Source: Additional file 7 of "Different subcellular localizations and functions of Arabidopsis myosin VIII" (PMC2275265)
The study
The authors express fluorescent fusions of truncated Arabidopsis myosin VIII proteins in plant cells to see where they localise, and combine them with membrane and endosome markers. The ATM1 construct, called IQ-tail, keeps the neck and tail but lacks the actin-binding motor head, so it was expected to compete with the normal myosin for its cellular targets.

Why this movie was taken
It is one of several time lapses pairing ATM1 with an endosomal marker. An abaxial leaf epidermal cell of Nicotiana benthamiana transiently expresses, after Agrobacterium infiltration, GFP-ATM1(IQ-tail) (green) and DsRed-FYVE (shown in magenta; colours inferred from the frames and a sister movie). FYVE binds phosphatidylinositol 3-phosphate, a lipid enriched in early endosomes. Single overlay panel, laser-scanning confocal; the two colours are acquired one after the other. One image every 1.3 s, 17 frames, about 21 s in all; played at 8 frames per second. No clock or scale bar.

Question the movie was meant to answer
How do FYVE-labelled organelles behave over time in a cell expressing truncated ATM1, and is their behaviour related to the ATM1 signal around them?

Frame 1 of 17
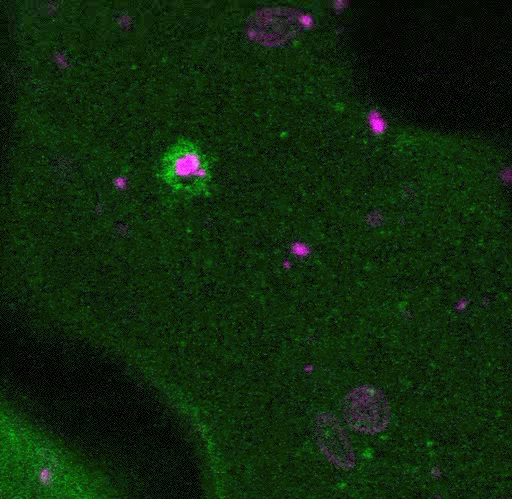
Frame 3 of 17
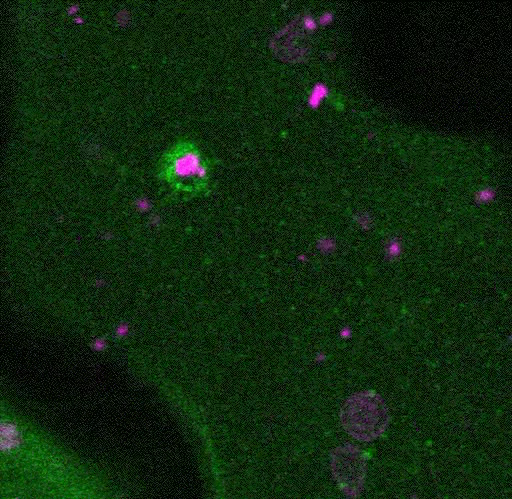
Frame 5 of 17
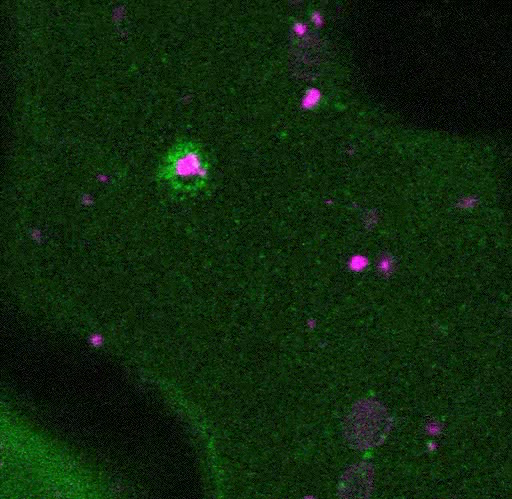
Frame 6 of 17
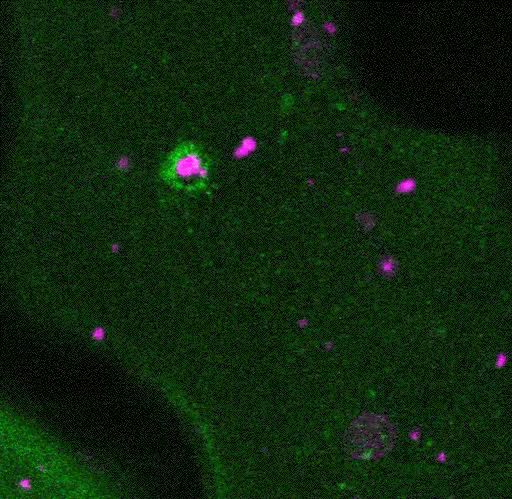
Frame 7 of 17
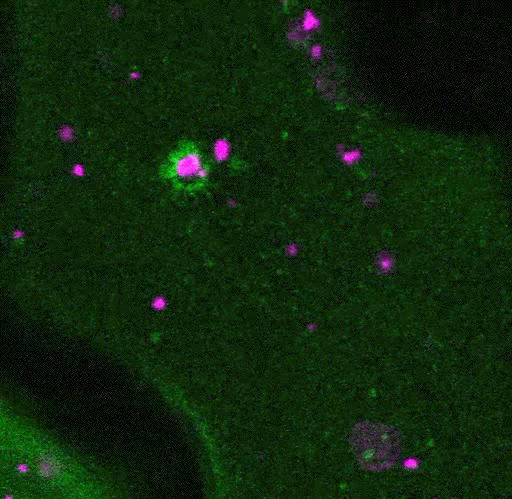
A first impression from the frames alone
The shell may mark a local site at the cell surface where ATM1 and FYVE membranes gather, rather than a coat on one endosome. In all 17 frames the FYVE core, its side lobe, the gap lacking both signals beneath it and the granular ATM1 halo keep the same place and orientation. Mobile two-lobed endosomes pivot when they pause, but this assembly does not rotate, so it is probably held at several points or rigidly packed. The halo is about as wide as a plastid, much wider than the ATM1 patches near moving endosomes, and its grains resemble the fixed cortical puncta. One possible explanation is a focal cortical domain, for example a wall apposition or paramural deposit provoked by infiltration, where multivesicular endosomes collect. Endosomes are known to accumulate at wall appositions in attacked plant cells. An expression aggregate or an unlabelled organelle sharing the shell are strong alternatives.

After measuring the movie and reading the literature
A stalled endosome cluster locked inside myosin
In one leaf cell, one body of endosome membrane inside a grainy collar of truncated myosin neither moved nor turned for about 21 seconds, while one smaller myosin-bearing endosome in a sister movie swivelled in place; the authors already report the stall, and why it is locked, or whether it marks a special site at the cell surface, is untested.

The tests that would settle what this body is (z-stack, wall or callose stain, photobleaching, expression series) cannot be run on this movie, and the one test of the surface-site idea that could be run came out against it.

The observation itself holds for one body in one cell, in 17 of 17 frames. A bright, lobed FYVE body sits inside a granular collar of GFP-ATM1. Its centroid stays within about 1.4 px, its axis within 79-88 deg, collar and core register to within 1-2 deg, and the grain pattern persists (correlation 0.56 across 16 frames against at most 0.19 in cytosol). The measure can see rotation. A two-lobed endosome pausing nearby swings by tens of degrees. In additional file 6, one stalled FYVE doublet with an ATM1 patch turns in place: axis SD about 41 deg over 10 distinct images, with both channels agreeing (p 0.015). The main core shrunk to that size keeps an SD of 3.8 deg, so size in pixels is not the reason. One correction: the gap below the core has about cytosol-level green, so it is a hole in the collar rather than a zone without ATM1.

Lack of rotation is ordinary for cortical ATM1. Ten of ten elongated clumps in additional file 3 keep their axis, and later work found ATM1-tail clusters on the membrane nearly immobile. The simplest reading is a large FYVE organelle or cluster caught in excess truncated ATM1; an inert co-aggregate is the main rival. Neither anchoring nor causation is seen. Against a simple ATM1 cause, a FYVE ring with no ATM1 patch is also static in all 20 distinct images of additional file 6.

The idea of a surface site where endosomes collect gains no support. Other FYVE bodies are no more common near the collar than elsewhere (6 within 60 px, null median 6-10), and five of these six match one visitor that leaves. Twenty-one seconds cannot exclude slow gathering. Multivesicular bodies do gather at wall appositions, but that is precedent, not evidence here.

The source paper reports the central fact: motionless FYVE bodies surrounded by excess GFP-ATM1, citing this movie, with arrest only under a large excess. Its Figure 5 shows only small ATM1-FYVE doublets. What is left as new is one rigid body against one pivoting doublet. That is a lead with one object of each kind, differing in size and cell.

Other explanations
Inert expression aggregate (about 25%): over-expressed DsRed-FYVE and GFP-ATM1 co-assemble. For: brightest object, rigid, single in the field, both proteins over-expressed. Against: S6 doublets are not like this. Not excluded, since no expression series or photobleaching exists; it overlaps with the best explanation.
Unlabelled or swollen organelle sharing the shell (about 11%): for, the hole in the shell is larger than the core and the shell is plastid-wide. Against: no rim or red signal in the hole (magenta 8-18).
Wall apposition or paramural site where endosomes collect (about 5%): the deciding tests (callose stain, wall or membrane marker, electron microscopy) cannot be run. For: cortical-looking focus and fixed position; MVBs gather at papillae. The one test possible came out against: other FYVE bodies within 60 px number 6, null median 10 or 6 at two thresholds (fraction of null at least as high 0.78 and 0.51); within 90 px 14 and 12 (0.91 and 0.68). Five of the six close detections are consecutive frames 6-10, matching the one two-lobed body that pauses and leaves. 21 s is too short to exclude slow gathering.
Plasmodesmal pit field (about 4%): ATM1 marks pit fields with callose, but this looks like the outer face of the cell (inferred) and a pit field gives no reason for a FYVE core.

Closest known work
Nearest, PMC2275265 (opened): same movie; reports the stationary ATM1-surrounded FYVE body. What is left as new: only that it also does not rotate, while one stalled doublet in S6 does.
PMC8750215 (opened, passages): ATM1 IQ-tail clusters at the membrane in N. benthamiana hardly move (0.177 +/- 0.22 um maximal displacement over 50 frames), partly with remorin 6.6. Same construct; no endosome mention in the passages returned. It makes a non-turning ATM1 clump expected.
PMC2533098 (opened, passages): myosin-Vb as a tether of peripheral endosomes in HeLa cells. Similar tethering idea; different myosin, locked by an inhibitor rather than headless.
PMC6047128 (opened, passages): review of MVBs and paramural bodies near papillae; precedent for the first reader's idea, no myosin VIII mentioned in the passages read.
PMC10357013 (opened, passages): ATM1 in root meristem, plasma membrane localised; no such body in the passages read.
PMC5342341 (abstract only): DsRed tetramers aggregate in mouse tissue. PMC5316917, PMC6041470 (abstracts only): wall change in infiltrated tobacco; cell wall appositions.

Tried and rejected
Repeated frames and drift in the main movie: rejected. S6 is stored in triples, so its counts were cut to distinct images. S6 rotation as pixel noise or small size: rejected (two channels agree, shrunk core stays rigid). A truly empty gap: rejected. Gathering of FYVE bodies at the shell: no excess; the first run wrongly dropped the large two-lobed body by an area limit, so it was redone. A visible ATM1 coat as necessary for stalling: rejected by the static FYVE ring in S6. Lack of rotation as evidence for a special surface site: rejected, 10 of 10 S3 clumps also keep their axis. Bleaching of shell versus puncta: too noisy to conclude. Searches for myosin VIII at penetration sites and for ATM1 shells round endosomes found nothing closer than the source paper.

